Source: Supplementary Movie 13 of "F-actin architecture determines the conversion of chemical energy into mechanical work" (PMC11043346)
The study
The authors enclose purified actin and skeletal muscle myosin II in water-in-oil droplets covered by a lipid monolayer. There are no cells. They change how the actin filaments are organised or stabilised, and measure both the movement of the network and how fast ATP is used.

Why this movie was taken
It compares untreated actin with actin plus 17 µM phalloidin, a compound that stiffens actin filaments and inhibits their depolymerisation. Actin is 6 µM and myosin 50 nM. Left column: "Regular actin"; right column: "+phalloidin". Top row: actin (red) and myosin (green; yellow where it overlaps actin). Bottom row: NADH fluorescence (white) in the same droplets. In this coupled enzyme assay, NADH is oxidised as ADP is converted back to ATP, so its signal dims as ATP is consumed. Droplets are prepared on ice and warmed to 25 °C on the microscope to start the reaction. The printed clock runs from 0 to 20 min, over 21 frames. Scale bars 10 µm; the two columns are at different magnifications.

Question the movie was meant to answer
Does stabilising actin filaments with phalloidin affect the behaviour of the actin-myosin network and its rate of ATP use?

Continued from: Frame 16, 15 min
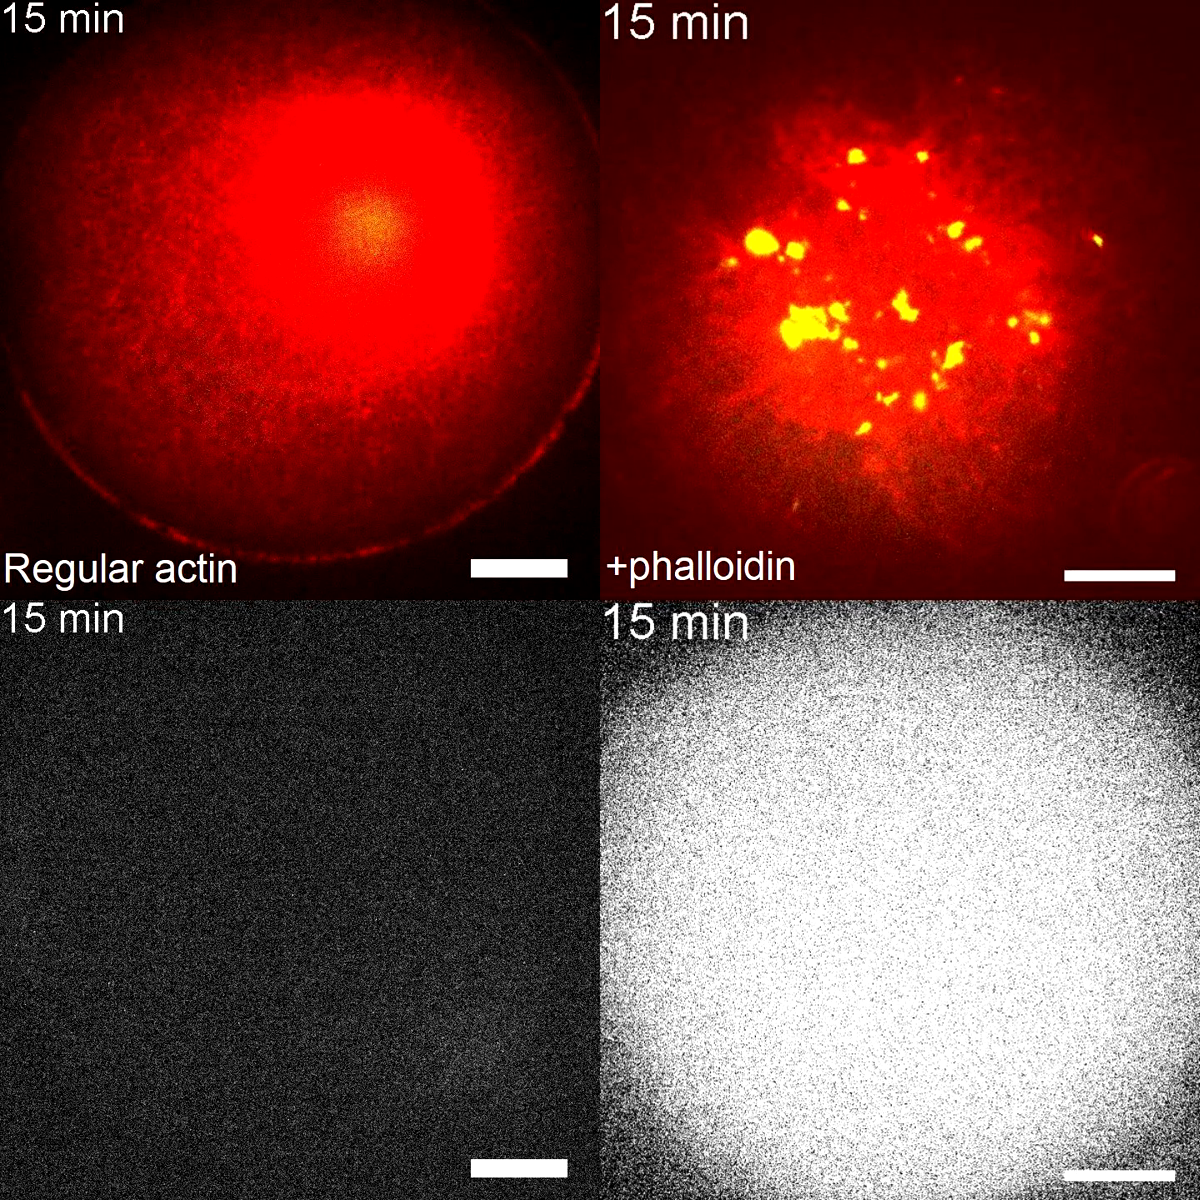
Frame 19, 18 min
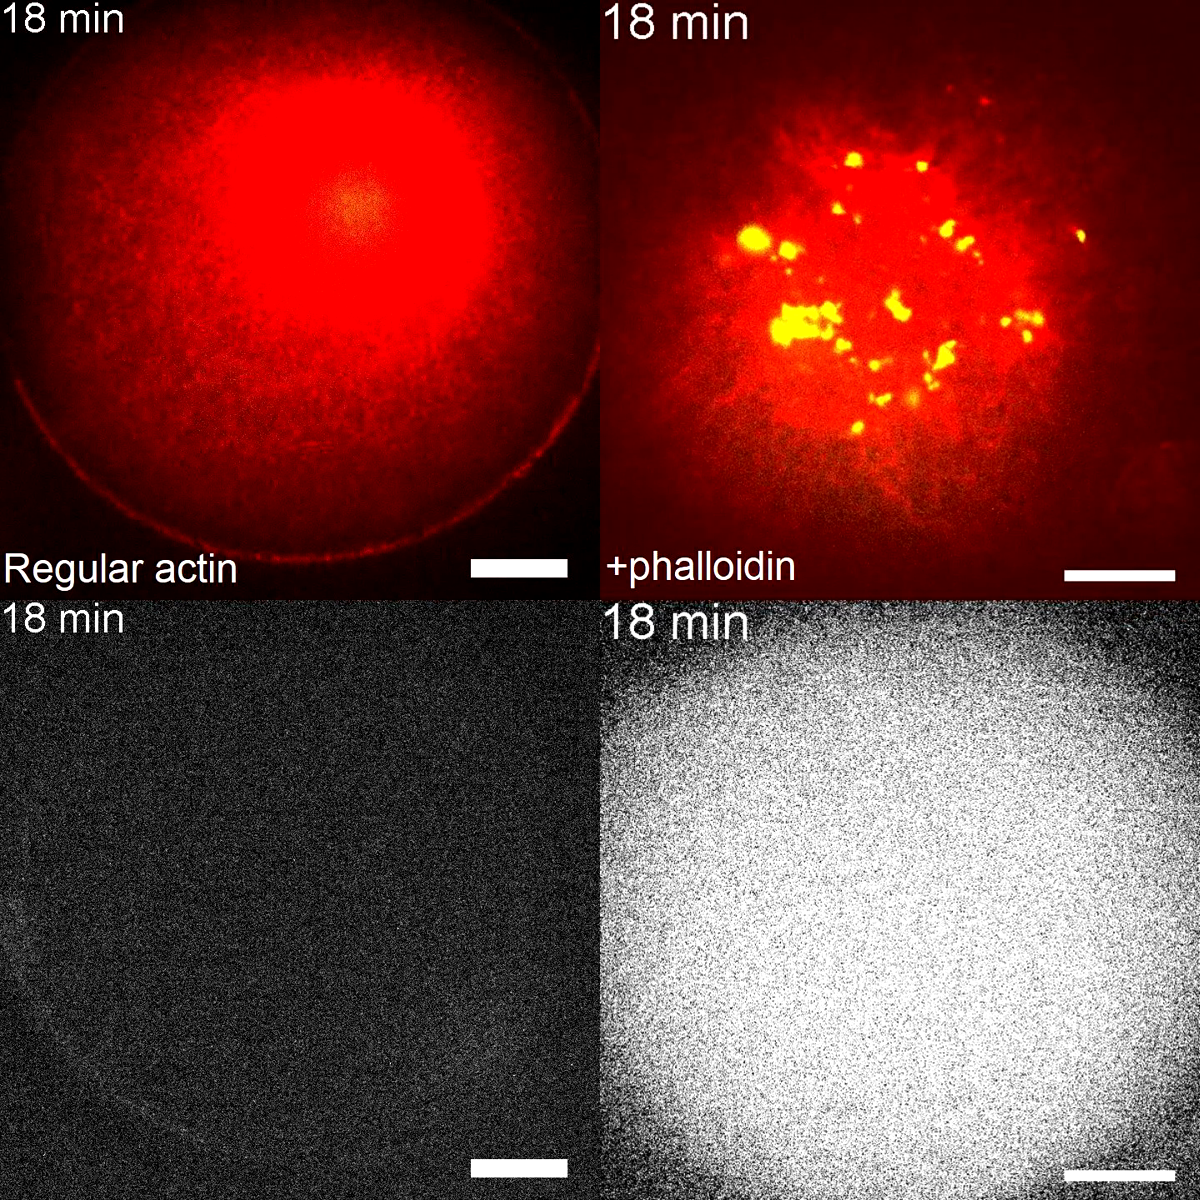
NADH in the phalloidin droplet is still falling slowly, now with almost no contraction alongside it. The loss continues each minute, and the greying that began at the margin has spread into the centre. This supports a slow drawdown throughout the droplet, revealed first where the signal was least saturated. After shared drift is discounted, most foci hold their spacing and only a few peripheral ones move inward, by less than about 1 µm. Heads may be cycling against a balanced, stiff network, but the pace resembles that of the blebbistatin-treated companion droplet, so little motor work is needed to explain it and bleaching may account for some.

In the untreated droplet, the contracted actin cloud nearly keeps its size but shifts about 2 µm, mostly between 16 and 17 min, toward the nearer boundary. The actin rim stays put, so the cluster moves within the droplet. It is probably drifting rather than contracting further, and the fainter myosin glow may mean it sits deeper out of focus. NADH stays at background, so the contrast holds: untreated actin exhausted the assay by 13 min, while the stabilised droplet retains much of its signal at 18 min.

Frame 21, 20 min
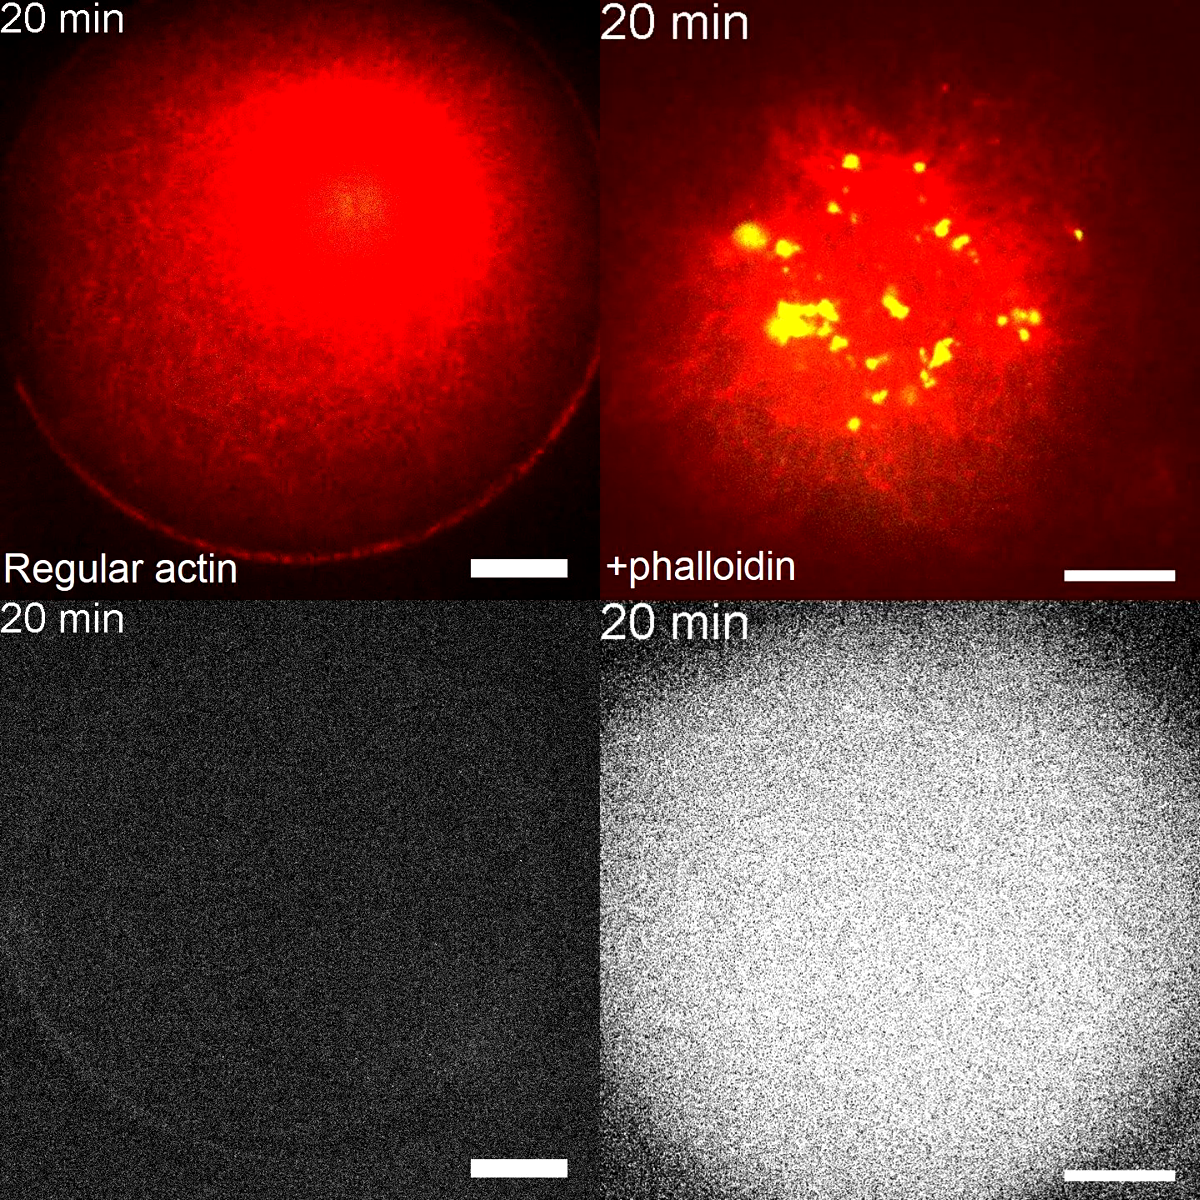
The phalloidin droplet is still losing NADH at the end, with a network that has almost finished contracting. NADH dims again at 19 and 20 min, greying further inward, yet much remains, perhaps about half of the starting signal judging from the less saturated margin. Foci mostly drift together by about 0.3 µm, and only the top and bottom ones close in, by roughly 0.5 µm.

In the untreated droplet, NADH stays at background and the contracted cloud stays put. The thin actin around it shows no measurable gain in texture, so there is no sign of new assembly there.

Stabilised actin therefore contracts into a connected, multi-focus network and draws down NADH more slowly, judging by one saturated droplet per condition. Its late loss is no faster than in the blebbistatin-treated companion droplet, so myosin may be adding little to it by now. Actin without myosin, in another companion movie, also dims far more slowly than untreated actin with 50 nM myosin. Lost actin turnover alone therefore may not explain the saving, unless myosin was breaking untreated filaments and speeding their turnover. Breakage is plausible, though myosin filaments can fragment even phalloidin-labelled actin on a membrane [PMC3545444]. Slower motor cycling on stiff, loaded filaments is an alternative this movie cannot exclude.

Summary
Skeletal muscle myosin II pulls actin filaments together using ATP, and the linked enzyme assay oxidises NADH as that ATP is regenerated. At 0 min, both droplets hold diffuse actin, scattered myosin foci and saturating NADH. By 3 min both networks are contracting. In untreated actin, foci converge by about 7 min into one off-centre cluster, later only a hazy glow, inside a rounded actin cloud about 25 µm wide, with thin actin remaining around it. NADH dims visibly by 6 min, nears background at 12 min and is gone by 13 min, while the cloud persists.

With phalloidin, myosin foci move inward mostly before 6 min, then creep. Strands link them, some neighbours merge, but many stay separate to 20 min. Stabilised links probably hold this network in mechanical balance. NADH there dims clearly only by 15 min, and much remains at 20 min. Both networks thus contract, with different architectures and apparently different fuel costs.

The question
Partly. Phalloidin changes how the network behaves: one contracted centre forms in untreated actin, but a connected, multi-focus network forms with phalloidin (6, 12 and 20 min). The phalloidin network still contracts, so filament turnover is probably not needed for contraction. NADH loss is slower with phalloidin: at 12 min untreated NADH is almost gone, while the stabilised droplet stays near saturation. The less saturated margin loses perhaps half its signal in 20 min, which suggests roughly a third of the untreated pace. That ratio is only rough, because starting levels are saturated and only one droplet per condition is shown. Some of the slow loss may not be motor work: companion droplets with actin alone or blebbistatin-inhibited myosin dim at a broadly similar pace, and one without either protein greys at its margin. The movie cannot tell reduced actin turnover from slower myosin cycling.

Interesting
ATP use does not stop when movement does. Untreated NADH falls at a nearly constant pace from about 7 to 12 min, though convergence is mostly over by 7 to 8 min. Myosin may cycle without net shortening, or actin may keep turning over inside a steady-looking cloud. I am confident that NADH loss outlasts convergence, but saturation hides the pace during contraction, so the two may not be separated in time. Photobleaching part of the cloud, alongside unsaturated NADH imaging, would reveal hidden turnover or flow.

The untreated cloud persists after NADH is gone. It may be held by rigor myosin, entanglement or continuing motor activity on leftover ATP. Persistence is clear; its cause is unknown. Measuring ATP directly, or adding blebbistatin at that stage, could separate motor tension from passive holding.

A thin actin rim is faintly visible at the untreated droplet's boundary from the start, grows sharper over the first 6 min and lasts to 20 min. A similar rim appears in the companion droplet with actin but no myosin, so contraction is not needed to make it. Some filaments may adhere to the lipid or be confined there, escaping contraction. It also stays in place when the cloud shifts after 16 min. Focus could affect its visibility. Z-stacks and lipids with different charge would test this.

